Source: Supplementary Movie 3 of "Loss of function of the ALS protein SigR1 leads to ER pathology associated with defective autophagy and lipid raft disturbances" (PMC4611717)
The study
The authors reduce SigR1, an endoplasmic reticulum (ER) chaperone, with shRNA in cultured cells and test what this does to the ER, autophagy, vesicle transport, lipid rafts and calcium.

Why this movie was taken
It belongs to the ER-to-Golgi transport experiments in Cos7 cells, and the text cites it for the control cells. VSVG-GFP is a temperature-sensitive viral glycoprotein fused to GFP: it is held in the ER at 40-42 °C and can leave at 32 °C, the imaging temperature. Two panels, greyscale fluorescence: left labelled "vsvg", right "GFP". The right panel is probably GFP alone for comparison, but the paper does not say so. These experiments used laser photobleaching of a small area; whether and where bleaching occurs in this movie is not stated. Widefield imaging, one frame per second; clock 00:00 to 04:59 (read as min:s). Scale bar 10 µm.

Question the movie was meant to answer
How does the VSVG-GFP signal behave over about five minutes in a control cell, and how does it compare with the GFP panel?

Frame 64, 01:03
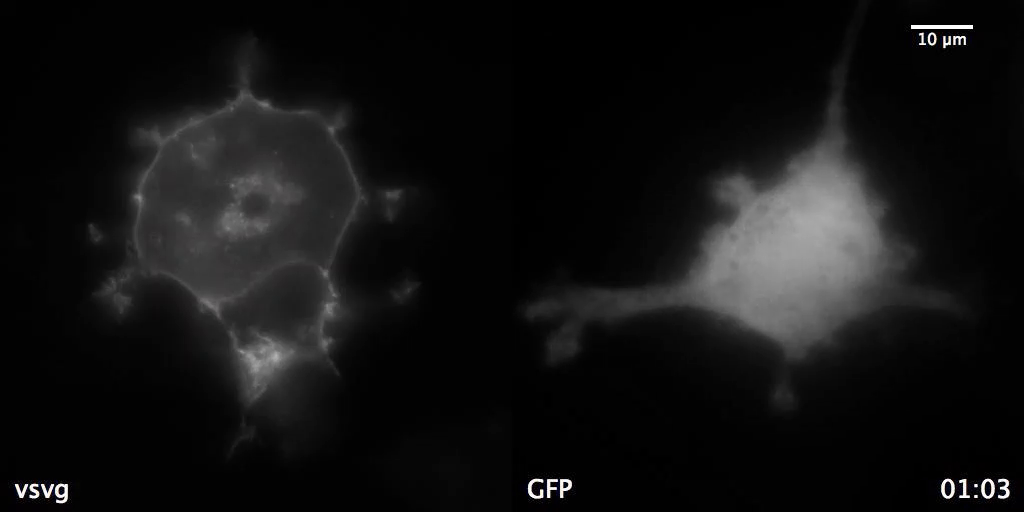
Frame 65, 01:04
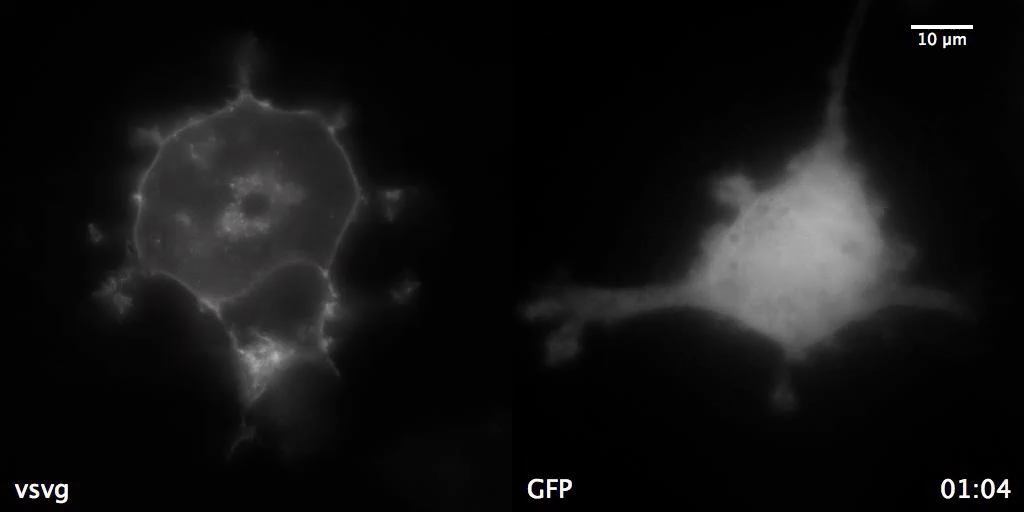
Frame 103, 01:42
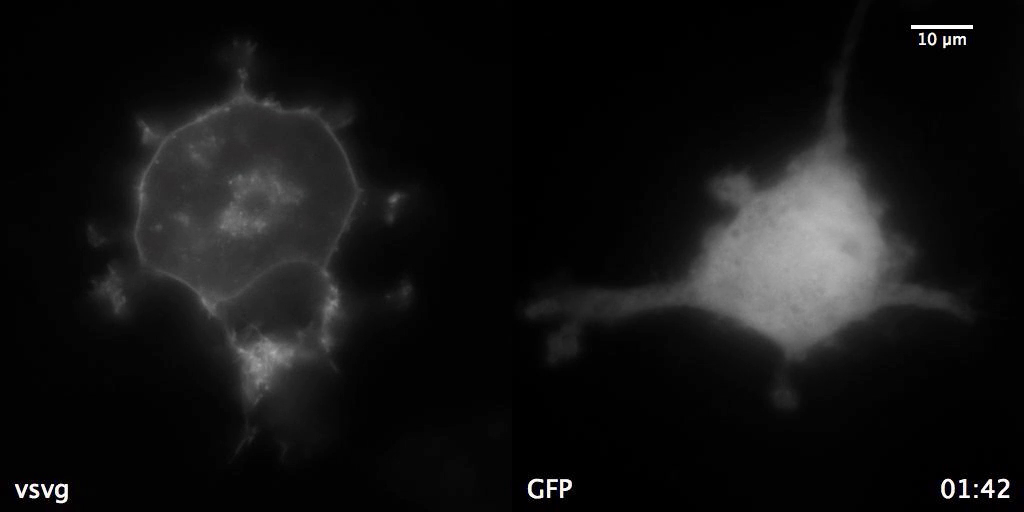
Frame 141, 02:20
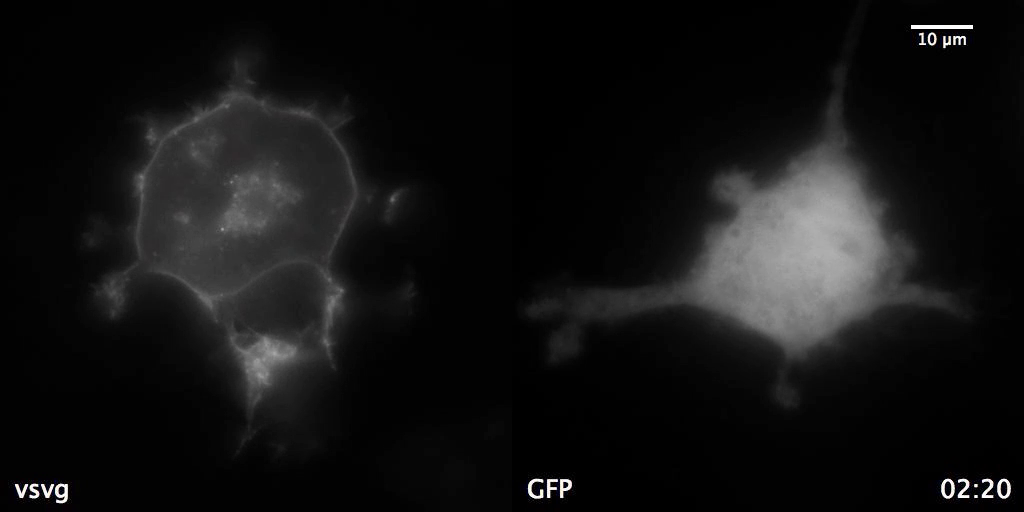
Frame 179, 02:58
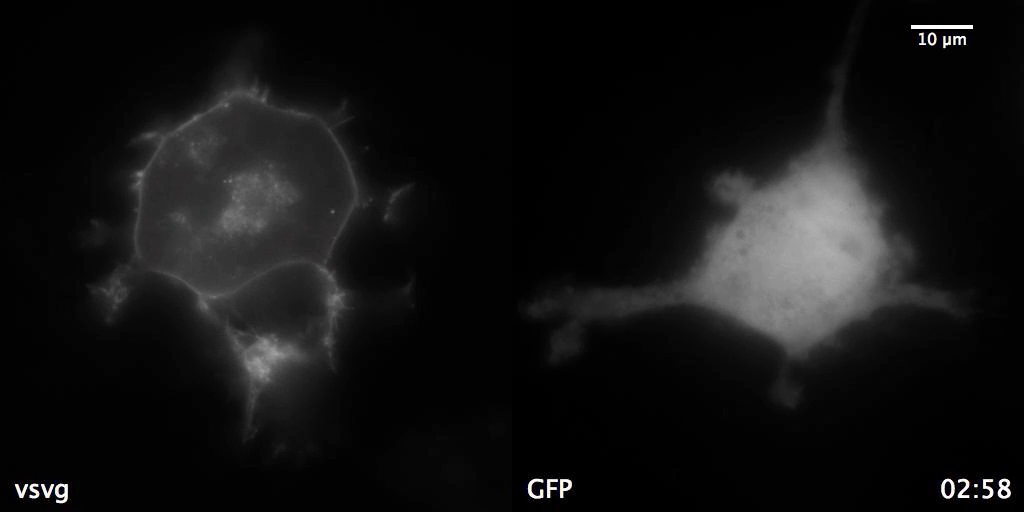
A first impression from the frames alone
The bleached Golgi cluster regains cargo signal without draining the unbleached cargo beside it. Seen: a sharp hole 4-5 µm wide at 01:03 softens by 01:42 and cannot be picked out by 02:58. Measured in the notes: the flanks dim no more than the whole cell, while the cluster's total signal above the haze rises by about a quarter between 01:04 and 02:58. Inference: exchange confined to the cluster would conserve its total, so part of the recovery probably comes from outside, such as ER carriers, endosomes or retrograde cargo. Out-of-focus membrane, focus change and reversible GFP dark states remain alternatives. If the supply is external, a partial-Golgi bleach reports incoming flux as well as local mixing.

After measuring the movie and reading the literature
Bleached Golgi patch refills without draining its neighbours
After a laser darkened the middle of the Golgi in a cell carrying a glowing cargo protein, the spot partly refilled while the surrounding Golgi barely dimmed, so some of the new light may have come from elsewhere in the cell, as the authors assumed, but the source was not tested.

What could not be tested comes first. Blocking ER exit, fixed cells, 3D stacks and whole- against half-Golgi bleaching are needed to name the source of the recovered signal, and these movies contain none of them.

What is seen: a flash at frames 61-63 burns a hole in the middle of the Golgi cluster. Its centre climbs, corrected for fading, from 0.34 to 0.56 of the pre-bleach level by 02:58 and 0.64 by the end. The hole vanishes to the eye partly because the surrounding Golgi was dimmed too. The first reader's 'unbleached' flanks lost about 20% some 5 µm out (my scale estimate).

The main observation survives. If the core had refilled only from the cluster, the flanks should have lost 6-36%, depending on haze, fading and starting frame. They changed by -1% to +22%. They stayed above expectation in 3 of 3 cells with a clearly refilling core: this cell, the shRNA control and the SigR1 knockdown. So this behaviour is not special to control cells. Total signal above haze rose 28% uncorrected here.

Several measurements cut the other way. Without haze subtraction or correction, starting after the fast dark-state phase, the extra total is only 3-4%. Raw light within 80 pixels is constant. In the two ER-stressor cells the uncorrected total does not rise, but far-cell correction produces rises of 7% and 17%, so a corrected rise alone is not proof of supply. A separate bright structure rose 33% above its haze. Fine structure in the bleached core did not return.

The GFP-only panel jumps about 10% within seconds of the flash and then only fades, the expected mark of reversible dark states, and too fast for a rise lasting minutes. Bleached haze above and below the Golgi is the strongest rival. Outside the cluster, equally bleached haze recovers less than the cluster, but haze inside the core cannot be measured.

I conclude that some outside supply is more likely than not (about 55%); its source and route are untested. Figure 4 shows this same cell and already attributes recovery to inward delivery. I found no test there that excludes mixing within a partly bleached Golgi. The nearest paper opened, PMC8999060, bleached part of the Golgi in VSVG-GFP cells and found fast or absent exchange depending on cargo load. What is left is a modest signal balance on the authors' own movies: a new case of a known kind.

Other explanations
1. Refill of bleached ER and surface-membrane haze above and below the Golgi (about 20% as main cause). For: widefield; the total gain falls from +32% to +6.5% without haze subtraction; core fine contrast falls 4.20 before, 2.02 at frame 103, 1.23 at 295, although mean excess is also lower. Against: haze outside the cluster at similar bleach level recovers less.
2. Redistribution from Golgi just outside the mask or plane, no real import on the 13 µm scale (about 15%). For: raw 80-px disc flat. Against: corrected signal rises at every radius out to 80 px.
3. Reversible GFP dark states (about 3% as main cause; early part likely). For: the GFP panel jumps 0.708 to 0.779 in about 5 s, then only fades. Against: starting 12 s after the flash still leaves +23% total with haze subtraction.
4. Focus change or cluster compaction (about 7%). For: far-cell fine contrast falls 5.45 to 4.85 by frame 179; two other bright structures gain 5% and 33% haze-subtracted, 1-4% without subtraction. Against: the gain is centred on the hole; the failed balance is seen in 3 cells.
5. Lateral mixing in the cluster alone: fails the intensity balance in 3 of 3 refilling cells, if widefield intensity is conserved, which is assumed. It may supply part of the core.

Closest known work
NEAREST: PMC8999060 (opened). It bleached half or a small area of the Golgi in VSVG-GFP cells: recovery fast when much cargo was moving, low or absent when little was; it also bleached the Golgi zone and examined arriving carriers. Same: partial-Golgi VSVG FRAP, with mixing and arrival both considered. Left as new here: only a flank-and-total balance on these widefield movies, in passages read of that paper not given.
PMC9861033 (opened): bleached part of the Golgi mass and used the bleached/unbleached Golgi ratio, read as diffusion along the Golgi. A ratio cannot separate drained flanks from outside supply.
PMC2732982 (opened): small-area Golgi bleach of Arf1-GFP, read as turnover; different protein.
PMC3958450 (opened): whole-Golgi bleach of cholera toxin to measure delivery; avoids the mixing problem.
PMC4169462 (opened): GFP photoswitching acts in seconds and distorts FRAP.
PMC2132955 and PMC2481404, recalled as leads, could not be opened.

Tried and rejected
Confined exchange as the whole explanation: fails in 3 of 3 refilling cells. GFP dark states as main cause: rejected on timing. Drift and repeated frames in the main movie: rejected. ER-stressor cells as a clean negative control: only partly, corrected totals rise 7% and 17%, and their reference areas are small and themselves bleached. Fine structure as proof of new Golgi cargo: went against it or uninformative. Depletion of the rest of the cell: not resolvable from fading. Other bright structures as focus controls: noisy, one rose 33%. Literature searches for a VSVG flank balance: none found in the open collection.

